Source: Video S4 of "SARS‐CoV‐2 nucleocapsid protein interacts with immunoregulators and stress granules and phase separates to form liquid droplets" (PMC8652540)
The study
The authors look for host partners of the SARS-CoV-2 nucleocapsid protein (NCAP) in A549 human lung cancer cells, ask how it relates to stress granules, and study the physical behaviour of the purified protein with RNA.

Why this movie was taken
It belongs to the test-tube part of the work; there are no cells in the field. Recombinant NCAP fused to GFP, made in bacteria and purified, was mixed with total RNA from arsenite-treated A549 cells (the methods give 60 µM protein and 0.05 µg/µL RNA) and placed as a drop in a glass-bottom dish. Green is GFP-NCAP; the caption calls the bodies droplets. It is a single fluorescence panel, apparently from a laser scanning confocal microscope. The methods give one image every 0.5 s for 5 or 20 min for droplet movies, but which length applies here is not stated, and some frames of the file are repeats. No clock or scale bar is visible in the frames supplied.

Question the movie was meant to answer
How do the GFP-NCAP droplets behave over time?

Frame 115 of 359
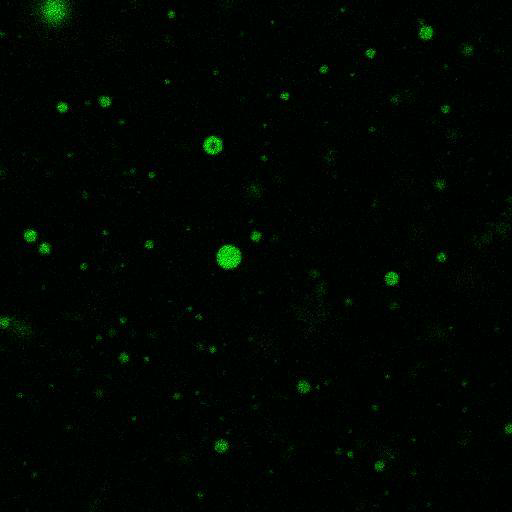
The nucleocapsid protein has condensed with RNA into dense bodies suspended in a dilute solution. In other work, NCAP pairs through its C-terminal domain and grips RNA through its folded domains and positively charged disordered stretches [PMC7699647, PMC7737613]. One RNA can therefore bridge many proteins, and above a threshold this weak, multivalent network separates from solution. Such condensation is thought to help package the viral genome. Here the RNA is cellular, probably mostly ribosomal, and unlabelled, so GFP reports only NCAP. The paper's RFP-G3BP1 droplet movie shows this same field, so these bodies apparently also hold that stress-granule protein and are probably mixed condensates.

Condensation is already well under way: GFP-NCAP is concentrated in many bodies of very different sizes, with little signal between them. The larger ones have round outlines, as expected if surface tension shapes a liquid, although roundness alone cannot exclude a gel that set after rounding. Blurred bodies probably lie above or below the focal plane. One large droplet has a GFP-poor centre, about half as bright as its rim, perhaps a pocket of dilute solution or a region of different composition. Two neighbours sit close together, less than a droplet's width apart.

The coming frames test fluidity: liquid droplets that meet should fuse and relax into one sphere, whereas hardened ones should stick and keep their shapes.

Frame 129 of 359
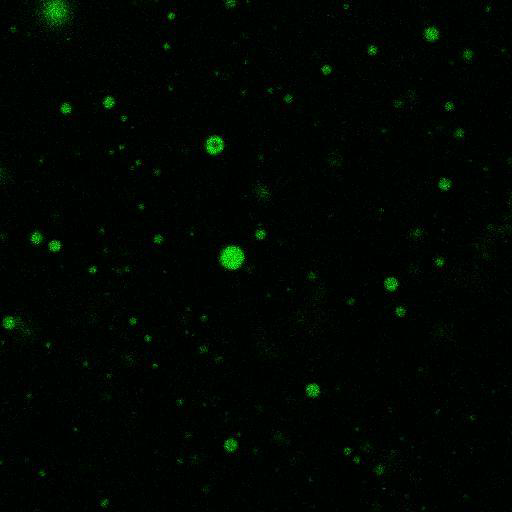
The droplets are being carried by the fluid and jostled by it, and I can follow no fusion in this interval. Most small and mid-sized bodies across the field shift the same way, while some on the far side, especially near its edge, hardly move or take a different course, so slow, uneven flow in the drop probably adds to Brownian motion. The largest droplet and the hollow one move less than most. Flow should carry large and small bodies alike, so these two have perhaps settled near the glass, where fluid is slower.

The close pair travels together, turns about its own axis and ends slightly farther apart. A clear gap separates the two throughout, so their failure to merge says nothing about fluidity.

One small droplet blurs and fades while another sharpens, more likely movement through the focal plane than dissolution or growth. The GFP-poor centre persists at about half the rim's signal, so it is a lasting feature rather than momentary noise.

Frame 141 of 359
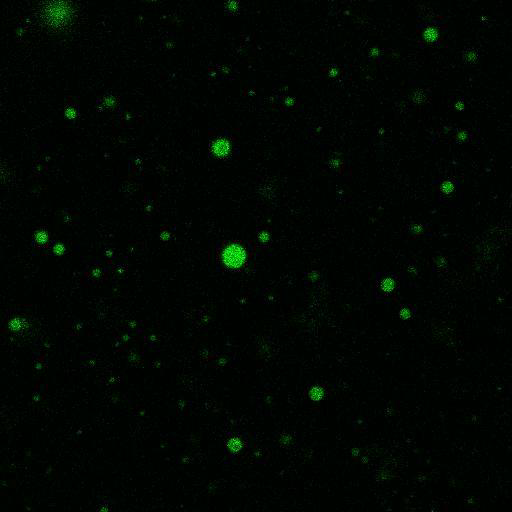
The hollow droplet's GFP-poor centre fades from view in this section. The dark core is distinct early on, narrows briefly, reopens, then shrinks over the last few frames until the protein signal nearly fills the disc. The droplet's outline follows the core: it is widest and sharpest when the core is darkest, and about 7% narrower, with a softer edge, when the core is faint. That is what a sphere with a pocket near its centre should show as it moves a little in depth, because only a section near the equator cuts the pocket and the full width together. Filling of the pocket by NCAP and RNA would not by itself narrow the outline, so I would not call it filled.

This droplet drifts about as far as its smaller neighbours while the largest barely moves, so my suggestion that both had settled near the glass now holds only for the largest.

I can follow no fusion. The close pair keeps turning at nearly constant spacing, which again leaves fluidity untested.

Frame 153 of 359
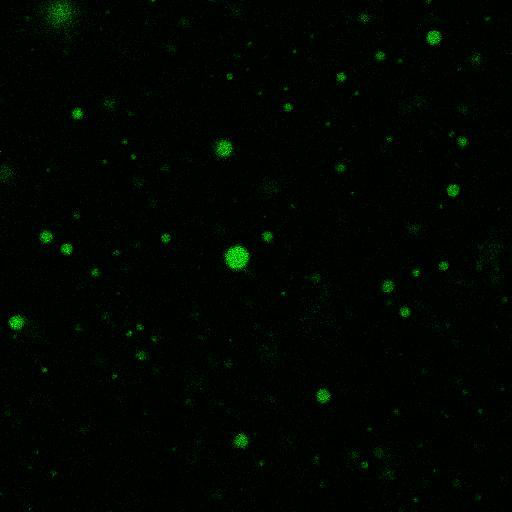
The hollow droplet still has its pocket. The GFP-poor core is clear again soon after the start, fades, returns faintly around mid-interval and is gone by the end. Each return comes with a slightly wider disc, and at the end the outline has narrowed by about a tenth and its edge has softened. A core that comes and goes in step with the droplet's width fits a central pocket that the section cuts only near the equator, as the droplet bobs in depth, better than NCAP and RNA filling it. Its absence at the end is therefore no evidence of filling.

Most droplets drift slowly the same way, but a few in other parts of the field hardly move, so flow remains uneven. The hollow droplet now moves about as little as the largest one, so travel alone is a poor guide to which bodies rest near the glass.

The close pair drifts slightly farther apart, and I can follow no completed fusion. Two smaller droplets below and left of the largest one are nearing each other and are worth following.

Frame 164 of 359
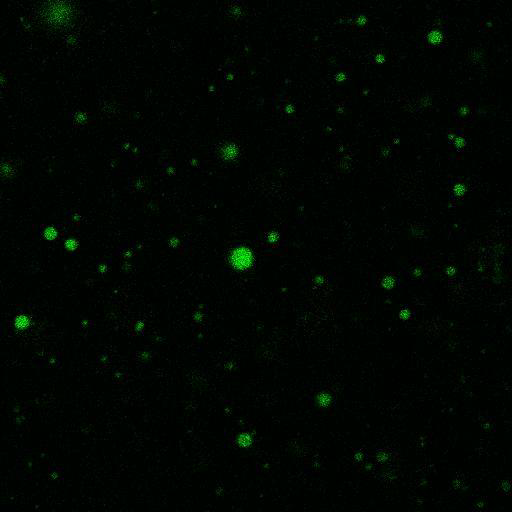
Two NCAP droplets fuse here. Below and left of the largest droplet, two small bodies start clearly apart and close the gap while turning about each other. They touch about midway through the interval, are joined by a neck for a few frames, and by the end form a single, slightly elongated body. It covers about 1.4 times the area of the larger partner and carries roughly the summed protein signal of both. Overlap at different depths would not be expected to give one smooth, shortening body while both partners stay bright and in focus, and the RFP-G3BP1 signal in the paper's movie of the same field shows the same sequence. So NCAP, with its RNA, can flow across the contact, and surface tension is already pulling the joined body toward a sphere. The close pair keeps its spacing and stays separate.

The largest droplet now drifts almost as far as its neighbours, so I withdraw the suggestion that it has settled near the glass. Droplets on the far side of the field mostly move less, so flow remains uneven. The hollow droplet just above it dims while its edge softens, which fits movement out of the focal plane better than loss of protein.

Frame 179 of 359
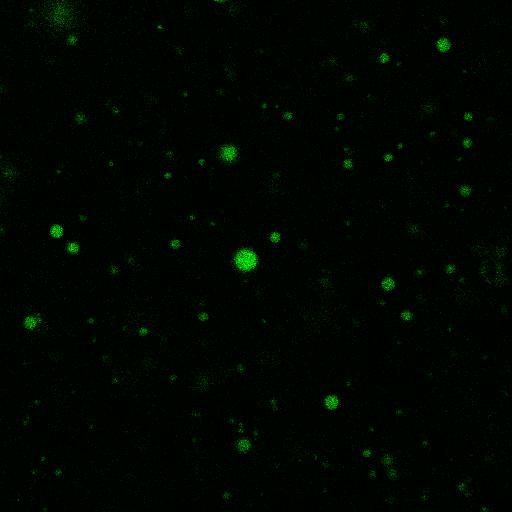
The fusion that began before completes. Within two or three frames the elongated body rounds up, and the single disc then stays whole. Its area matches that expected if the two parent volumes were pooled in one sphere. From contact to a round outline took about eight frames, so this material is liquid enough for surface tension to reshape it quickly. A small separate droplet then comes into focus well to one side of it, about two of its widths away, while the fused body is still intact. That is a third droplet and not the partner coming loose. The newcomer fades again without approaching. The fused droplet also dims briefly and returns to close to its earlier protein signal, as expected for a short excursion in depth.

The close pair keeps its spacing while its axis turns, so flow and thermal motion still carry the two as separate bodies. Toward the other side of the field, a droplet's tiny companion fades while its gap persists, so it probably left the focal plane rather than merged.

The hollow droplet above the largest one brightens and sharpens again, supporting movement in depth rather than protein loss.

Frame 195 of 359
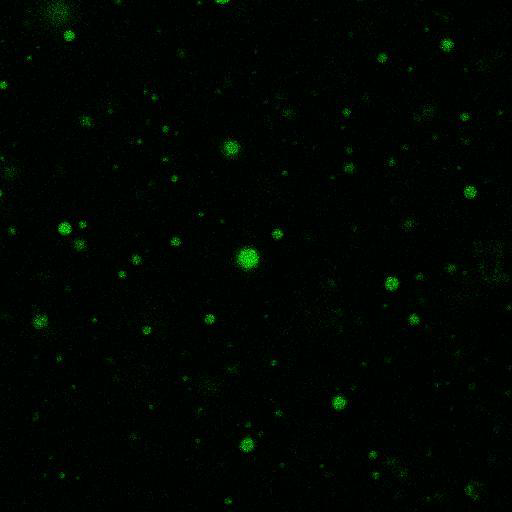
The nucleocapsid condensates stay separate here, but flow is gathering a third body toward the close pair. The pair drifts at nearly constant spacing while a smaller droplet beside it sharpens and the gap to the brighter member narrows gradually to a small clear space. This is the next contact worth following, although they could still pass at different depths.

Nearby, between the pair and the largest droplet, two small bodies fade together, then brighten together with their spacing almost kept. Shared movement through the focal plane explains this better than two droplets dissolving and recondensing in step, so local flow probably has a vertical part. The pair's dimmer member softens while its partner stays sharp, which also suggests a change of depth.

The largest droplet begins to look a little narrower as its edge softens, at unchanged central signal. That fits the section moving off its equator, so I see no clear ripening, in which large droplets would grow as small ones lose protein. No new fusion follows the earlier one, which fits how rarely droplets truly meet at this spacing; it does not mean that they have hardened.

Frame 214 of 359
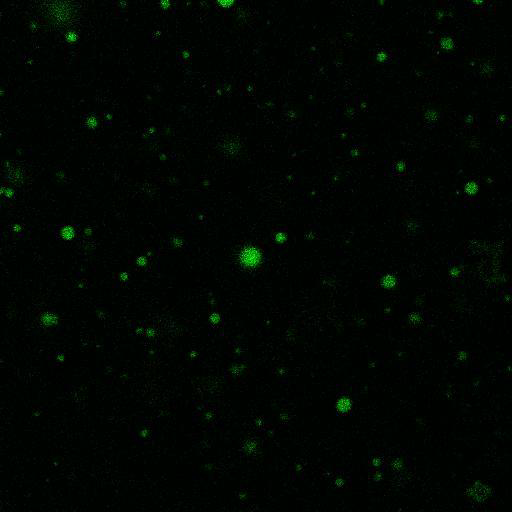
The condensates still meet without a new merger, and the contact I was watching did not happen. The smaller body that flow had brought toward the close pair keeps a clear space from the brighter member. The pair's dimmer member fades to a trace without approaching its partner, so it has probably left the focal plane rather than fused.

The two small bodies nearer the largest droplet again fade and return together, while the hollow droplet above dims steadily into a diffuse haze. The largest droplet also narrows by about a seventh as its edge softens, so its section is moving away from the equator. Different droplets fade at different times, which supports local vertical motion over protein loss.

Below them, a tiny body appears beside the small droplet formed by the earlier fusion and draws closer until only a thin gap remains.

Near the far lower corner, an irregular body comes into view as a ring of small lobes around a darker centre. The lobes cling together without rounding up, so some NCAP may be aggregated or arrested while other droplets flow, though what this body is remains a guess.

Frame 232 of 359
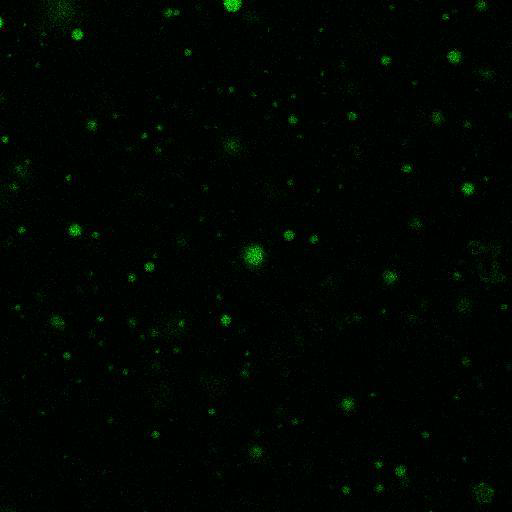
The condensates keep separating after close approaches, so the contact I was watching gives no fusion. The small droplet formed by the earlier fusion and the tiny body beside it dim together into haze while their gap persists, which fits both leaving the focal plane. At the droplet above them, nearer the largest one, another tiny satellite travels alongside at nearly constant spacing, fading and brightening. Its gap never closes, so it tests neither sticking nor merging; a shared flow or a loose link would look alike.

Elsewhere two small droplets, one above the other near the far lower edge, move clearly apart, so they were not bonded. The smaller body beside the close pair's brighter member sharpens at nearly constant spacing, again suggesting movement in depth. The lobed body near the far lower corner keeps its irregular outline, so its parts are not relaxing into a sphere as the fused pair did.

The largest droplet holds its apparent size and drifts about as fast as the smaller bodies to its left, while the far side hardly drifts, so flow remains uneven. No ripening is evident.

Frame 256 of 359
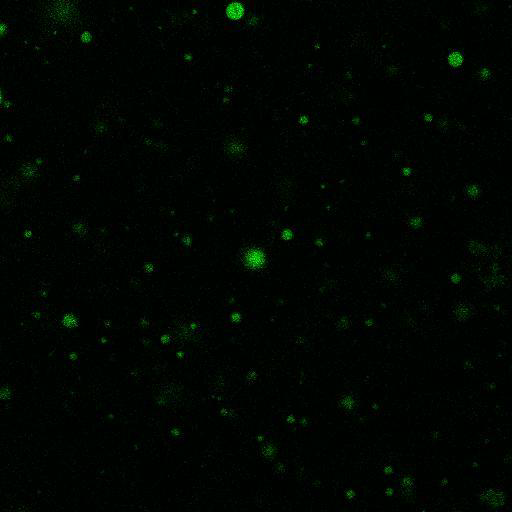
The condensates still mingle without a new fusion I can follow. Below and left of the largest droplet, beside a broad out-of-focus haze, two small bodies are distinct through mid-interval, and one compact, brighter body sits there at the end. Coalescence of liquid droplets could do this, but their gap does not close beforehand: one fades where it is while the other, the droplet formed by the earlier fusion, sharpens. Movement in depth therefore fits better, and the fused droplet is still a single round body.

Near the lower edge, a tiny body travels with a mid-sized droplet that sharpens and dims again, yet a gap persists. Nothing shows attachment; neighbours carried by the same flow would look alike.

The close pair's brighter member and its companion now dim late and almost together, whereas of the two small bodies nearer the largest droplet, only one fades. Such local differences again favour vertical motion over dissolution or bleaching.

Two large droplets near the upper edge sharpen into crisp discs, consistent with surface tension, and the largest keeps its apparent size.

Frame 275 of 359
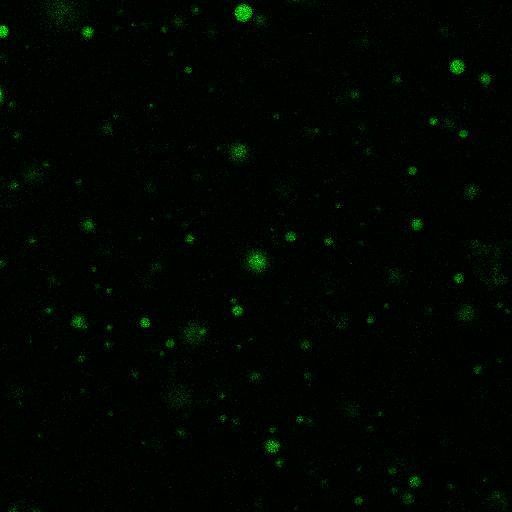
The condensates stay dispersed, and flow brings several pairs closer without a new fusion I can follow. Just below the largest droplet, a tiny satellite holds its distance from a small droplet at first, then closes in over the last three time points until only a thin gap remains. Farther down, two small bodies also draw together and nearly abut while staying distinguishable. Both are worth following for coalescence.

More informative is the haze I noted below and left of the largest droplet. It brightens, probably a large droplet rising toward focus, and a small compact body overlaps its rim and travels with it at nearly constant offset. That body may be stuck to its surface without merging, or simply carried with it at another depth.

The hollow droplet above the largest one regains protein signal, as does a mid-sized one near the lower edge whose two satellites stay separate. Such recoveries fit vertical motion and argue against bleaching or dissolution. The contrast with the earlier fusion, which rounded up within about eight frames, suggests that these neighbours are mostly not in true contact.

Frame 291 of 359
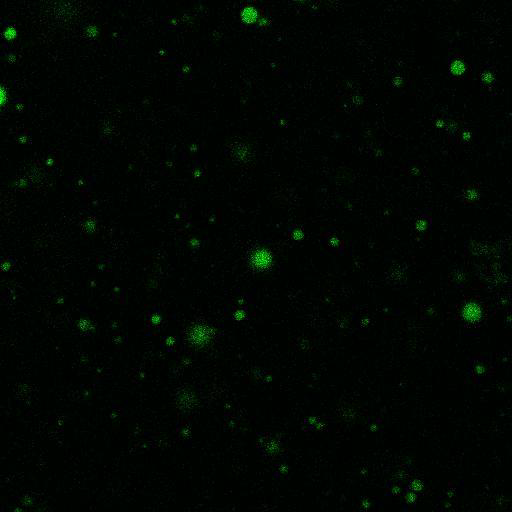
The largest condensate gives a new candidate for fusion. A small shoulder of protein signal appears on its lower left flank near mid-interval, then disappears, leaving a round, brighter disc. A liquid droplet that had taken in a small neighbour would round up like this, but I see no neck, and the slight gain in apparent width comes with a sharper edge, as focus alone would give. A small body passing at another depth is equally possible.

The other contacts do not coalesce. The satellite below the largest droplet stays close, then stands off again. Two small bodies farther down travel together at nearly constant spacing as their axis tilts, so they could be adhering without merging or simply sharing the flow. The body over the brightening haze slides slightly outward and fades, which weakens my suggestion that it was stuck there.

A large droplet on the far right brightens into a crisp disc while the hollow one above the largest dims to haze, again favouring local vertical motion over bleaching. No contact here repeats the neck and rounding of the earlier fusion.

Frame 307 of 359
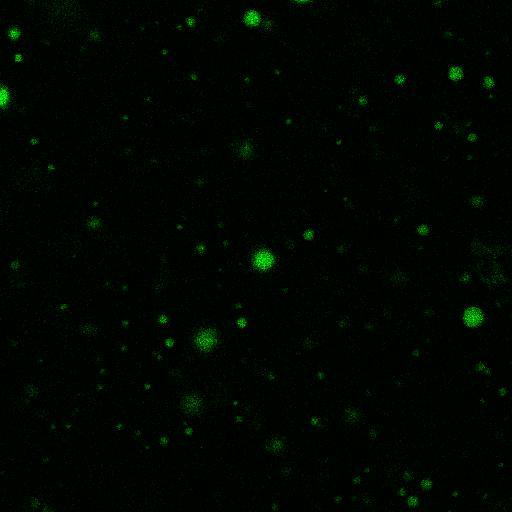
The condensates mostly come in and out of focus rather than change, and I still see no new fusion. The hazy droplet below and left of the largest sharpens into a rounder, brighter disc. Its upper right flank carries a faint shoulder at the start and again near mid-interval, which is gone by the end. Absorption of an attached small droplet would look like this, but so would a body passing at another depth, and I see no neck.

Beside it, a tiny body appears next to a small droplet by mid-interval, stays close with a thin gap, then fades. The two bodies travelling together farther down become nearly one at the last time point, but one simply dims in place and the survivor gains neither size nor brightness, unlike the earlier fused droplet, so its partner probably left the focal plane.

The satellite below the largest droplet stands farther off, and two members of the cluster near the far lower edge spread apart, so neither pair was firmly bound. The largest droplet looks crisper and only slightly wider, as its section nears the equator again, giving no sign of ripening.

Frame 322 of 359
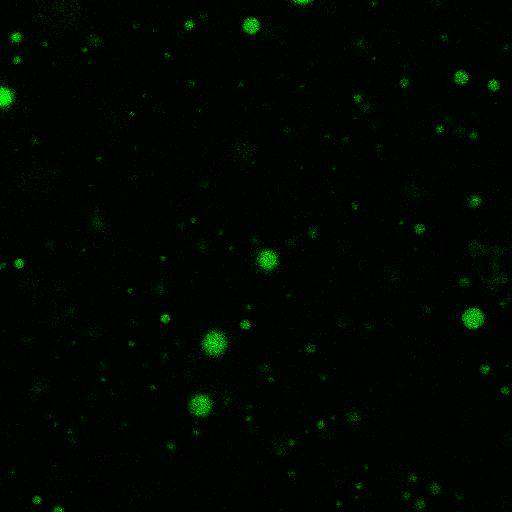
Two large condensates are moving into focus rather than forming or growing. The droplet below and left of the one I have called the largest, and the haze beneath it, steadily gain protein signal as their edges sharpen. The upper leads and the lower catches up at the end. Neither visibly absorbs a neighbour, and protein uptake would not by itself turn haze into a crisp edge. Because protein-rich droplets are denser than the buffer, big ones may be settling through the focal plane, though vertical flow would look the same.

In focus, the upper one now looks wider than my "largest". That droplet, however, has narrowed by about a quarter since the first frame while its edge softened, so it is probably being cut away from its equator and need not have shrunk. Apparent size here depends on depth, which makes ripening hard to judge.

To their left, one of two small bodies fades without approaching its partner. The satellite below the so-called largest swings around its neighbour with a persistent gap, so it too provides no contact, and this interval adds nothing to the earlier evidence of fusion.

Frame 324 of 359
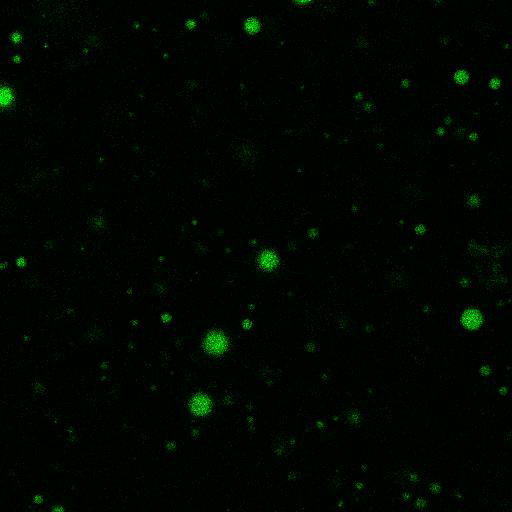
The nucleocapsid condensates barely change over these three frames, so this interval mainly shows how stable they are over a very short time. The two large droplets that had been sharpening keep their round outlines, spacing and roughly the same protein signal. That neither supports nor weakens my guess that they are settling through the focal plane.

Small bodies shift slightly in differing directions while the large ones move little, as expected if Brownian motion, which is stronger for small particles, adds to slow flow. The satellite above the small droplet between the two biggest central bodies keeps its gap, so it still makes no contact. On the far right, a small member of a loose cluster becomes distinct while its neighbours stay separate, and entry into focus explains this better than new condensation. Nothing merges or changes shape here, so the evidence for fluidity still rests on the earlier fusion.

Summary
NCAP binds RNA and pairs with itself in other work [PMC7699647], so many weak contacts can draw protein and RNA into dense condensates. Condensation was already well under way at the first frame: GFP-NCAP filled many mostly round bodies of very different sizes. The paper's RFP-G3BP1 droplet movie shows this same field frame for frame, so these bodies apparently contain the stress-granule protein too.

The droplets mainly drift with uneven flow plus Brownian motion, and pass in and out of the focal plane. One hollow droplet showed its NCAP-poor core only while its outline was widest and sharpest (about frames 90–149), as a central pocket would, and faded to haze by 214. The largest droplet narrowed by about a third between 115 and 285 as its edge softened, while two others sharpened between 291 and 324; depth explains these changes better than growth, dissolution or bleaching. Between frames 153 and 166 two small droplets met, formed a neck and rounded into one larger droplet, which could be followed until about 317. Two more pairs merged after 324. I saw no clear ripening. I found no repeated neighbouring frames, but the file shows no clock, so I give frame numbers rather than seconds. The last frame is only partly scanned.

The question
The movie answers it largely: the droplets drift, persist and, when two truly meet, can fuse and round up, so at least these behave as liquids. In the clearest case contact came at about frame 158, a neck at 160–162 and a nearly round body at 166. Its area matched the pooled volumes, and the protein signal was conserved. A second pair, far from the first, necked at about 331–337 and was round by 345; a third, smaller pair probably did the same at 338–350. The RFP-G3BP1 signal shows the same shapes. Each rounding took roughly 8–15 frames.

Fusion is rare because contacts are rare. Other close approaches (232–256, 291–307) ended with one body fading or separating, so they were probably at different depths. A single optical section cannot give viscosity or show that every body is liquid. In other work, N–RNA droplets partly lose mobility within an hour [PMC7699647].

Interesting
1. Large droplets contain NCAP-poor pockets: several in the droplet at the upper left edge in frames 1–25, one in the hollow droplet, and one or more in a large droplet low in the field after about 326. The pockets look less depleted in RFP-G3BP1, though that signal is near saturation. They could be dilute solution or RNA- or G3BP1-rich phases. I am sure of the pockets, not of their contents. Labelled RNA, an inert dye and unsaturated z-stacks would distinguish these.

2. A lobed, ring-like cluster near the far lower corner (about 190–264) never rounds up, while droplets elsewhere fuse within about 8–15 frames. It may be an arrested aggregate or droplets clinging to something unseen. I am confident of the shape and unsure of the cause. FRAP on the cluster and on a fused droplet would test it.

3. A faint, irregular patch near the right edge stays almost in place from about frame 160 to the end, while round droplets move around it. It may be protein-RNA aggregate or condensate wetting the glass; the paper's surface-wetting movie shows that GFP-NCAP can spread into irregular shapes there. I am fairly sure it is stationary and unsure what it is. Imaging at the glass and a passivated dish would help.

